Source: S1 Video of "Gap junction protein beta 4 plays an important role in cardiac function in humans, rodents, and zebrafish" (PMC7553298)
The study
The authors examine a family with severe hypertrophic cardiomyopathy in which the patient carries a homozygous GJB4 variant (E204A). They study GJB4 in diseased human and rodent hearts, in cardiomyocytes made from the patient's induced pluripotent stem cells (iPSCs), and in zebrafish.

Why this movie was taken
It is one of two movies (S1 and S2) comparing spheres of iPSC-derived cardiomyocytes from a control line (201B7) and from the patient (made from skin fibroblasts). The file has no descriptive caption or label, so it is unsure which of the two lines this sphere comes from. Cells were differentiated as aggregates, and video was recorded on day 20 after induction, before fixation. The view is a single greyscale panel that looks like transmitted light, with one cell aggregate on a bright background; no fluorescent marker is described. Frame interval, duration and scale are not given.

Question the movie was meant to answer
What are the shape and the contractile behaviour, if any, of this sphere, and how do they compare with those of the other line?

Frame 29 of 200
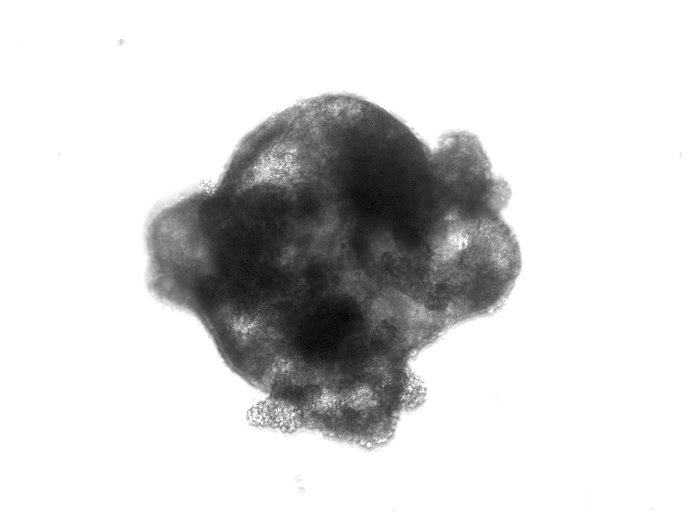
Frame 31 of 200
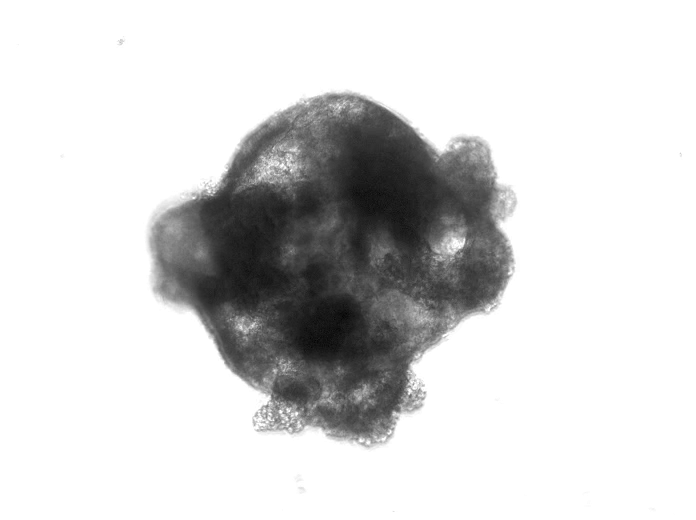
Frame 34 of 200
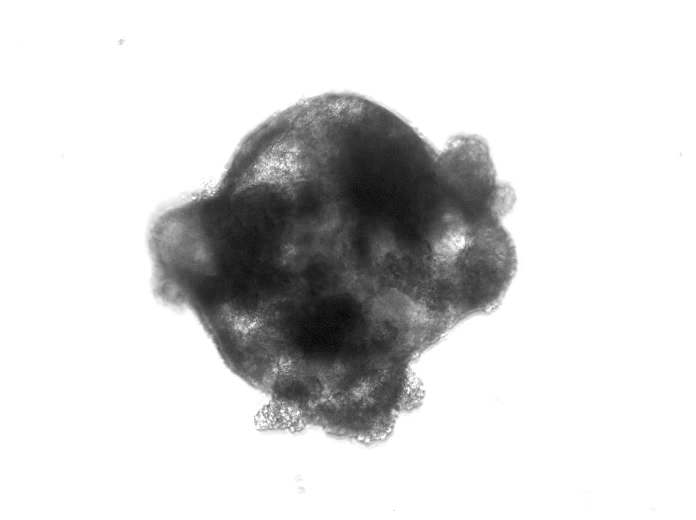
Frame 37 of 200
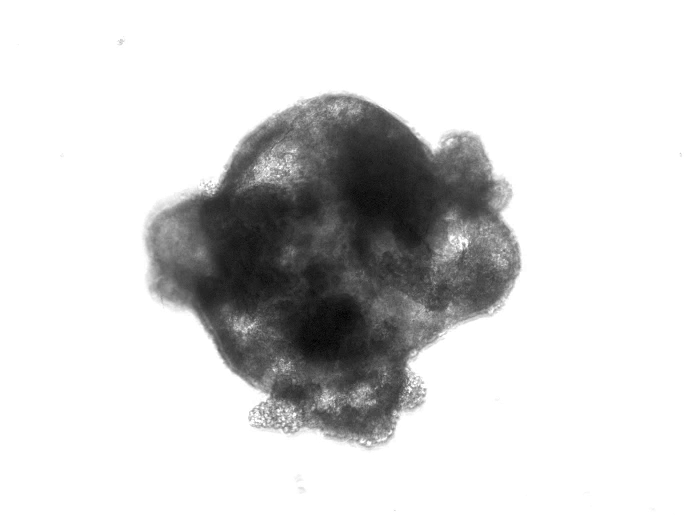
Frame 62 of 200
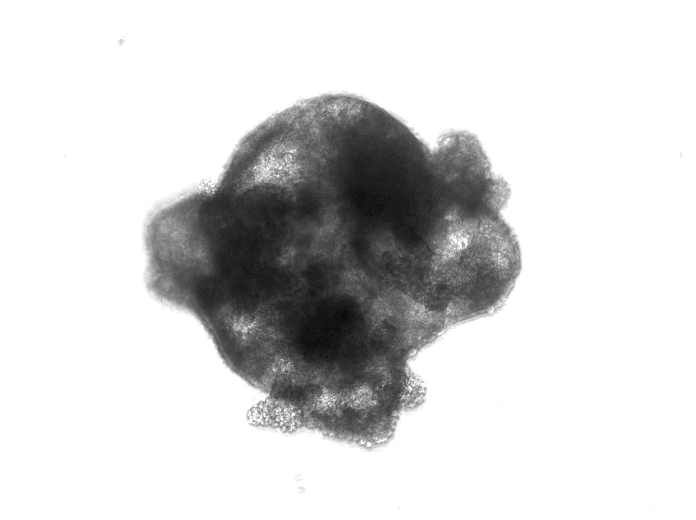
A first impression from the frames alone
The lower lobe repeats the right-hand lobe's contraction with a fixed delay of almost one frame. Seen: in all four beats the lower lobe darkens later and pales later than the right-hand lobe, by just under a frame in the earlier notes, and stays contracted about as long. Example: at frame 182 the right-hand lobe is already pulled in while the lower lobe still has open pale patches, and at 89 and 186 the loose cells are still drawn in as the right-hand lobe recoils. Inference: a delay that is equal at onset and offset fits later electrical activation across a narrow or weakly coupled neck better than viscous dragging, which should smear and lengthen the response. This matters because local conduction delay is what a connexin defect could alter, but the line is unknown.

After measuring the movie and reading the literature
Lower lobe of heart-cell ball contracts later
In all four beats of one ball of lab-grown heart cells, the upper part of its lower lobe starts to shorten about 0.4 to 1 movie frame after the right-hand lobe, which suggests that this tissue is switched on late, but no electrical or calcium signal was recorded to prove it.

The tests that would settle this, calcium or voltage imaging with motion blocked and pacing at several rates, cannot be run on this film, and one control went partly against the reading.

What is seen. In 4 of 4 beats of one sphere the lower lobe starts late. By image projection its half-rise follows the right edge by 1.05-1.06 frames, or 1.04-1.09 when each beat is measured with a template from the other three. Whole-lobe strain gives 0.76 and displacement 1.43 frames, so the lag is real but its size depends on the measure. Three of the four beats were sampled at nearly the same point of the frame clock, so the tiny spread flatters the precision. The lag did not change in the one beat that followed a shorter pause.

The first reader's second claim fails in 4 of 4 beats. Against the right edge, the lower lobe lets go 1.8-1.9 frames later and stays contracted longer. The lags match only if the inner right lobe or the top is the clock; against the left lobe they differ the other way. The argument "equal delay, therefore electrical" loses its base.

Is the lobe itself contracting? The proximal part loses 18-19% of its area, starting 0.55-0.89 frames after the right lobe, in 4 of 4 beats; loose clusters lose 3.2-3.9%, and a synthetic rigid shift gives almost none. This favours muscle that acts late. Against it, the far end lengthens by 14-16%, clusters presumed inert also narrow, the lobe rises with its neck, and a viscous filter of the right-edge trace fits better than a pure delay, although delay wins with three other drivers. The early outward movement is shared by neighbouring tissue and proves nothing. Late local contraction is about 65% likely, passive pull or tilt about 20%. Why it would be late, by slow conduction, slow coupling of excitation to contraction, or load, is untested.

In S2 the upper body moves 0.8-1.6 frames after the lower right side in 6 of 6 beats measured, by translation only, with the lower left side late as well. With one sphere per movie and no labels, nothing points to the connexin.

The paper says only that beating and morphology did not differ, and Fig 5, the one figure of this experiment, shows staining. Delayed contractile centres in label-free video of iPSC cardiomyocytes are published (PMC5583397), as is delay across joined spheroids (PMC5929561). This is an ordinary, measurable instance.

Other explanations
1. Passive pull, tilt or drag of a non-contracting lobe (about 20%). For: distal end lengthens 14-16% while proximal shortens, as in a tilt or a pull from the neck; neck moves up with the lobe (-3.1 to -3.9 px against -3.6 to -4.2); loose clusters show apparent narrowing; filter fits better with right-edge driver; longer relaxation. Against: 18-19% proximal area loss, about five times the clusters; onset rise as sharp as the right lobe's (25-75% in 0.84-1.16 against 1.08-1.36 frames). Tilt could fake area loss, so this is not excluded.
2. Muscle activated on time but held by the stronger body, or with slower local excitation-contraction coupling (about 15%). For: lobe lengthens slightly (exx up to +0.33%) before shortening. Against: it shortens while the body is still contracting.
3. Camera, drift or compression (under 3%): fixed dust, unlike lags in similar rows, rigid-shift control. Rolling shutter could add at most about 0.3 frame over these rows (inference).
4. Connexin-specific delay (under 5%): line unlabelled, one sphere per movie, S2 staggered as well, paper reports no difference in beating.

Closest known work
PMC5583397 (passages opened), nearest: optical flow in unlabelled iPSC cardiomyocyte layers separates contractile centres from passive deformation, shows centres beating at one frequency with progressively delayed phases, and resolves contractile waves at 10 frames/s. Same: delayed regional contraction in label-free video. Differs: flat cultures, different days, not a lobed sphere.
PMC5929561 (passages opened): voltage mapping of fused neonatal rat spheroids, step delay 102.2 +/- 27.4 ms across a fibroblast spheroid against 5.9 +/- 1.4 ms across a myocyte one. Same: late activation in a joined aggregate. Differs: voltage, rat, paced.
PMC13492994 (passages opened): brightfield strain asynchrony metrics in hiPSC cardiac microbundles.
PMC8313529 (abstract start only): mechanical communication between beating aggregates.
PMC10643565 (opened, no match for delay or propagation): 3D label-free contractility of clusters.
Left as new: only this instance, a lag in one lobed day-20 sphere.

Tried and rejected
First tracker had a sign error and diverged, replaced in a check. First S2 strain script returned nothing, rerun at half size; upper-body strain in S2 is too noisy to time. Withdrawn from my first draft: that the outward push marks late muscle (an inert lobe would be carried too); that the whole lobe shortens (the distal end lengthens); that contraction starts at the inner right lobe (by projection it is among the first, -0.27 frame, but by strain the left lobe, -0.27, and lower left, -0.57, precede it, 0.02); that the right edge relaxes first (by strain the lower left does, -1.01); that the four beats sample different frame phases (three lie within 0.16 frame), so the 0.01-frame spread overstates precision. Also rejected: equal lag against the right edge, and equal duration. Rate dependence is tested by one shorter interval only. No speed was computed: frame interval and scale are missing.

